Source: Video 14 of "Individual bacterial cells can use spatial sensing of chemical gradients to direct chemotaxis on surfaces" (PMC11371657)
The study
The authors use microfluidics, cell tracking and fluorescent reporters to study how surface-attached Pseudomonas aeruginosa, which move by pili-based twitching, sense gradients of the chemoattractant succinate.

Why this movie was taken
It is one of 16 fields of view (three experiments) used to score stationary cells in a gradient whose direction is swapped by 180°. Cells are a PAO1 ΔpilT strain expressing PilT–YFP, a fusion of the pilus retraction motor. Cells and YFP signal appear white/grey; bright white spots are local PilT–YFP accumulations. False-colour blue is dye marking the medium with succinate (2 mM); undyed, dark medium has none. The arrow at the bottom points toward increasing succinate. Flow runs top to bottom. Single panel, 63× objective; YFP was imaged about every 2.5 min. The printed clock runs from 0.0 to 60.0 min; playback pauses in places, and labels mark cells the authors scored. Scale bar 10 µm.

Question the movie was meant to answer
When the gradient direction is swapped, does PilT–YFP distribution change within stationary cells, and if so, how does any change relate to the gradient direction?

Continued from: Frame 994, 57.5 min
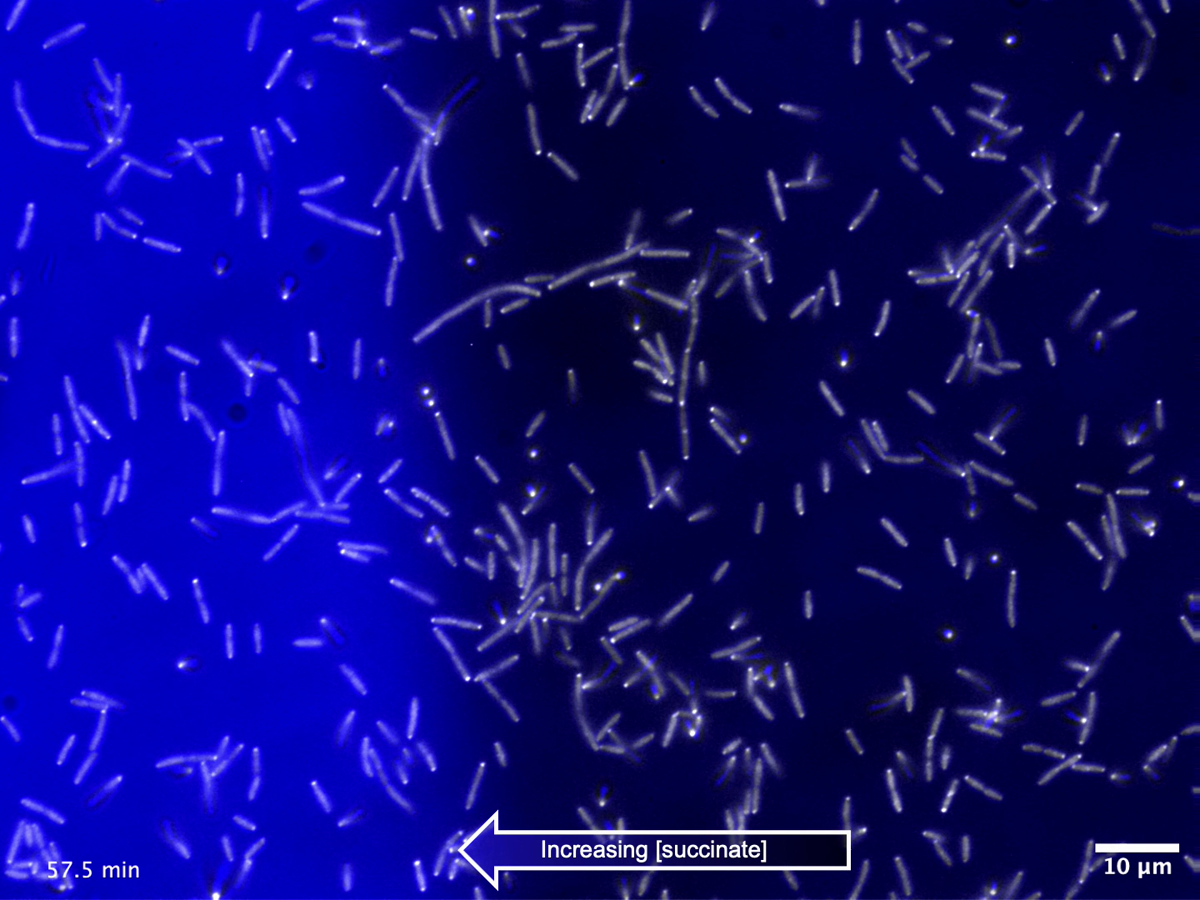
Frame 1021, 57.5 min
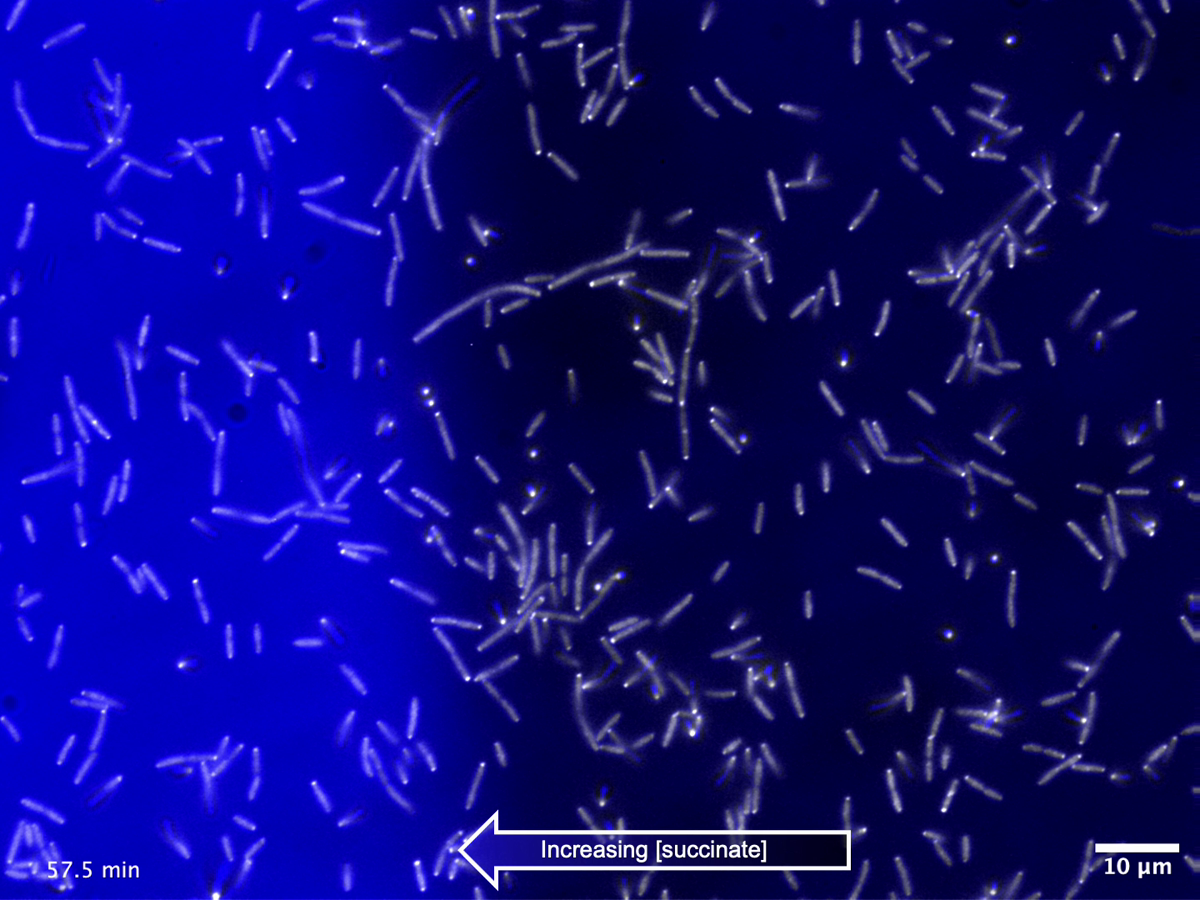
The cells did not change: playback is paused at 57.5 min, so the matching PilT–YFP spots add no evidence about polarity.

The held view does weaken my earlier use of the fan as a steady sampler of the spatial cue. Many of its rods lie nearly along the flow, and therefore across the gradient, so their two poles meet similar succinate levels and would show little directional response even if the cells can sense one.

The long, curved body that reaches toward the stream edge from the succinate-poor side spans a larger difference, being about 17 µm long, several times a typical rod. It has lain in this place since the first frame, its succinate-facing tip advancing by less than 3 µm, so it has met the reversed gradient for about 40 min. Its PilT–YFP is now mostly diffuse, with no conspicuous spot at that tip. Before the swap its other tip was the brighter one, and through much of the reversed gradient that bias remained, so this body shows no turn toward succinate. It is weak evidence, because it may be an elongated cell or an end-to-end chain whose middle was out of focus early on.

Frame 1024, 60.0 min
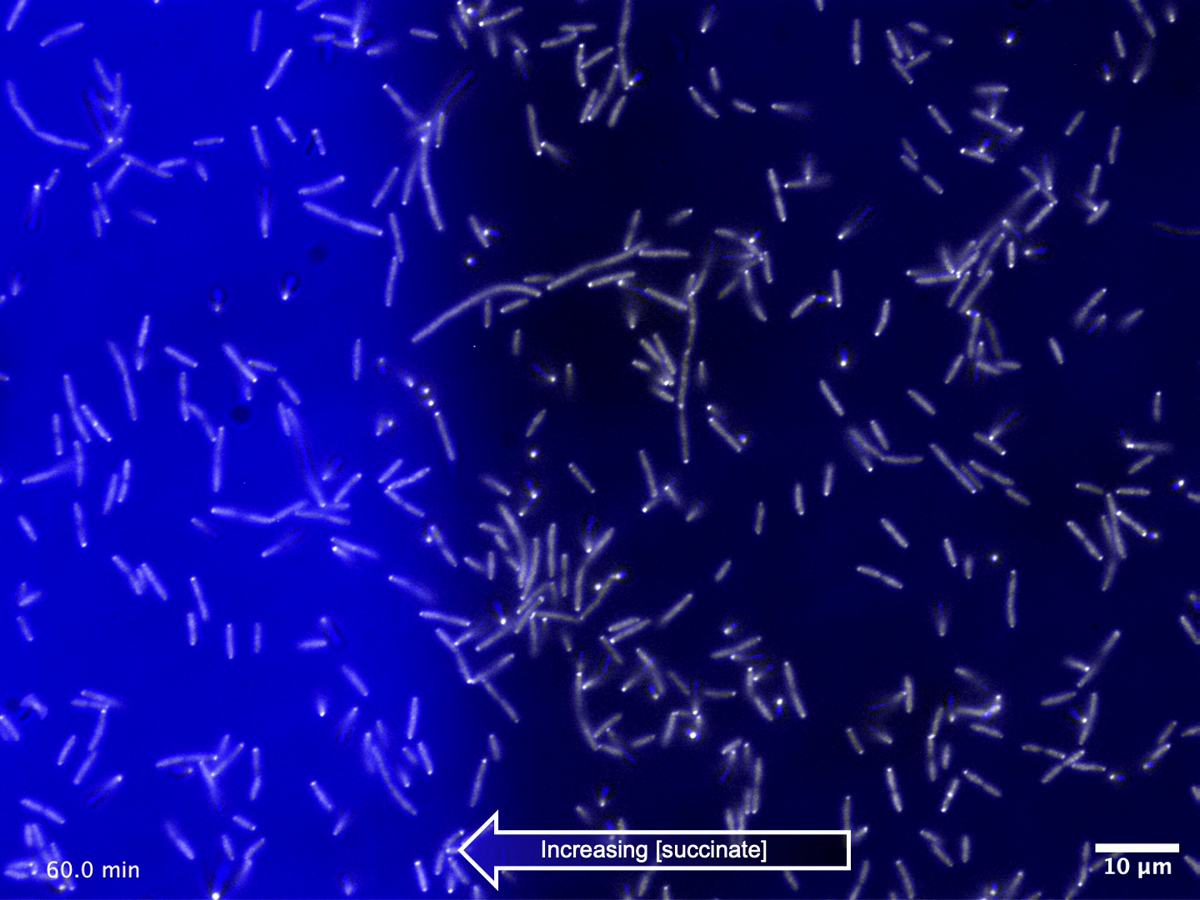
Anchored rods end the movie about 43 min after the swap, with PilT–YFP still showing no collective move toward succinate. Many rods carry spots at both poles, so modest rebalancing within single cells remains compatible with this view.

The two-segment rod outside the stream edge keeps its bright spot at the succinate-poor pole. The reading is less clean now: a neighbour's pole has moved against that end, so the spot may sum two cells, and another rod touches it near the middle, where it looks kinked. The same hinge was already visible at 52.5 min, before that newcomer arrived, so the kink more probably marks two daughters, or two joined cells, than a push.

At the stream edge, two nearly parallel rods give way to a V joined at their succinate-rich ends, probably by twitching or flow-driven pivoting. The long body reaching the edge stays put, still without a conspicuous spot at its succinate-facing tip.

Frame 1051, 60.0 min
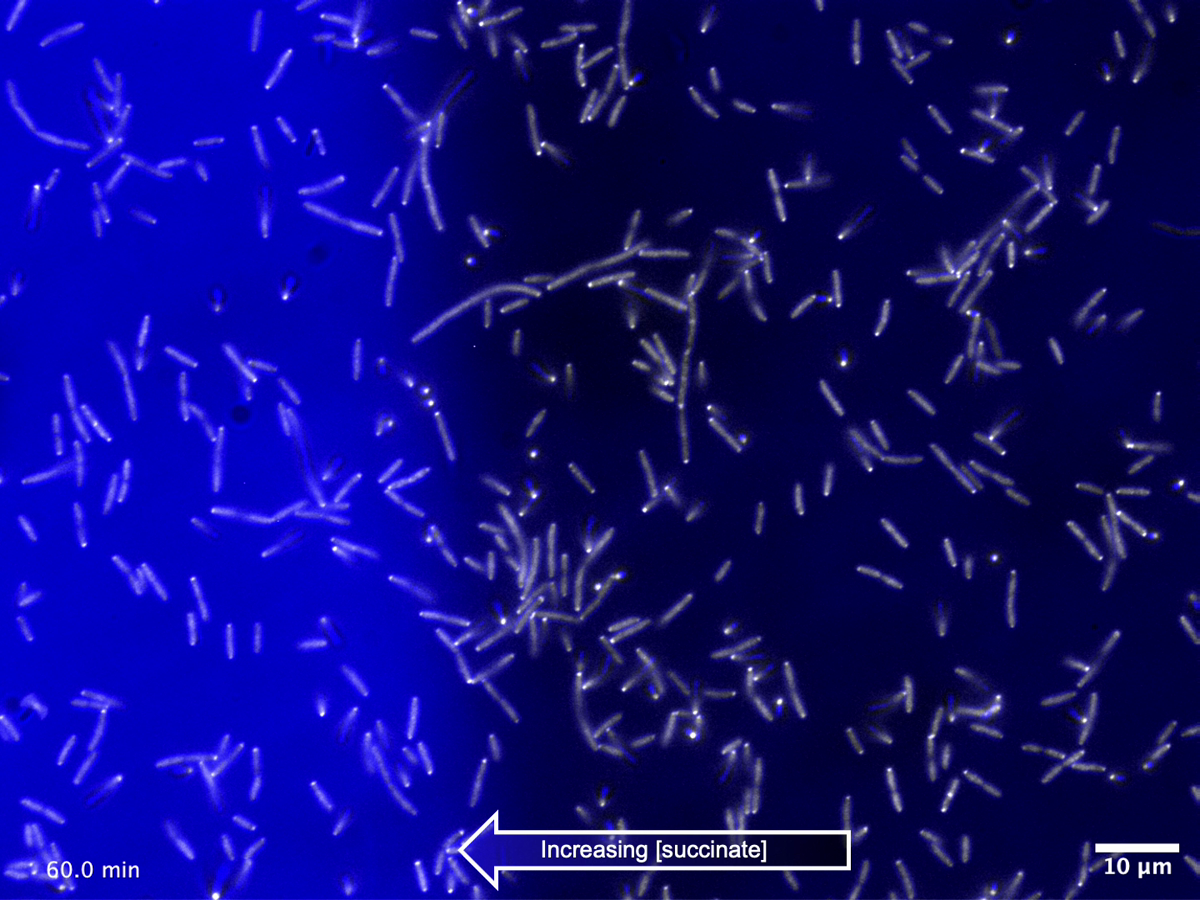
The cells did not change: playback is paused at 60.0 min, so the matching PilT–YFP spots add no evidence about whether polarity holds or shifts.

The held view does limit what can be read from the new V at the stream edge. Its two rods meet at their succinate-rich ends and the junction is bright, which could pass for PilT gathering at up-gradient poles. A third rod, reaching in from the upstream side, appears to end at or very near the same point, so the spot probably sums signal from two or three poles. Because these rods have only just rearranged, they also fall outside the stationary-cell test.

This field therefore ends with polar PilT–YFP accumulations in many cells but no collective realignment after the swap. What changed was the pole-to-pole balance inside single rods, toward succinate in some of the scored cells and against it in others. Whether one direction wins is a question of counts, and needs isolated, flat rods pooled across fields.

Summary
*P. aeruginosa* moves over surfaces by extending type IV pili from its poles and retracting them with the motor PilT, so the more active pole tends to set direction. Here PilT–YFP shows where that motor gathers, not whether a pilus is pulling. From 0.0 to 15.0 min, with the first gradient, many anchored rods carried spots at one or both poles over a diffuse, presumably cytoplasmic pool, and bright poles faced both ways. Between 15.0 and 17.5 min the succinate-rich stream changed sides, so cells that stayed put met a reversed spatial cue plus a sudden rise or fall in succinate. From 17.5 to 60.0 min the reversed dye edge drifted only about 5 µm. The population did not turn toward succinate, but single scored rods shifted PilT between their poles over 5 to 25 min, most toward succinate and one clearly the other way. Spot sharpness rose and fell in many cells together, before and after the swap, probably from focus. Other rods kept moving, tilting, separating from sisters, or detaching.

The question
Yes, PilT–YFP distribution changes within some nearly stationary cells after the swap, but this field alone only suggests a bias toward succinate. The authors marked nine cells on the last image before the swap, six correct and three incorrect. Of the six, cell 8 reversed its brighter pole toward succinate by 25.0 to 27.5 min, cell 5 did so at 22.5 min before fading, and cell 7 leaned that way later. Cell 4 ended brighter at its succinate-facing pole, but that pole was newly made by separation from a sister. Cell 9's spot overlapped a neighbour and cell 6 lay under the arrow, so I could not verify them. Of the three incorrect, cells 1 and 2 stayed brighter at the succinate-poor pole, with cell 1's spot strengthening, and cell 3 swung round.

Across all separate rods lying along the gradient, the mean difference between poles stayed near zero before and after, so any effect is confined to a minority or is small. Six of nine could easily arise by chance; the authors' marks in a second field (Supplementary Video 15) read 11 of 14 correct, in the same direction. Most scored cells lie where the dye is nearly flat, so the succinate difference they sense is unknown, and their temporal step came together with the spatial reversal.

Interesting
Some long bodies with several PilT–YFP spots are sisters not yet separated. Cell 4 parted from its sister by 27.5 min, and an arm of the V-shaped pair opened at its middle by 52.5 min. Cell 4's constriction was only slightly brighter than its body beforehand, and the new pole gained a spot about 10 min after parting. PilT may therefore build up at a new pole mostly after separation, which would imitate a response to succinate whenever that pole happens to face up-gradient. I am fairly sure of the separation, less so of the timing; scoring new and old poles apart would test it.

Some bodies seem held at one end while the rest moves, as at the downstream stream edge around 55.0 min, and others tip upright on one pole. Adhesion at one pole might let flow turn a cell and change the gradient it samples. I am fairly confident of the movement, less so of the tether; faster imaging at several flow rates, with and without pili, would help.

Many rods keep PilT–YFP at both poles. A review describes PilT as even at both poles in surface-sensing cells [PMC12632253], so two spots may be the resting state. Opposing pulls might also help hold such cells still; labelling pili while imaging PilT–YFP would show which poles retract.

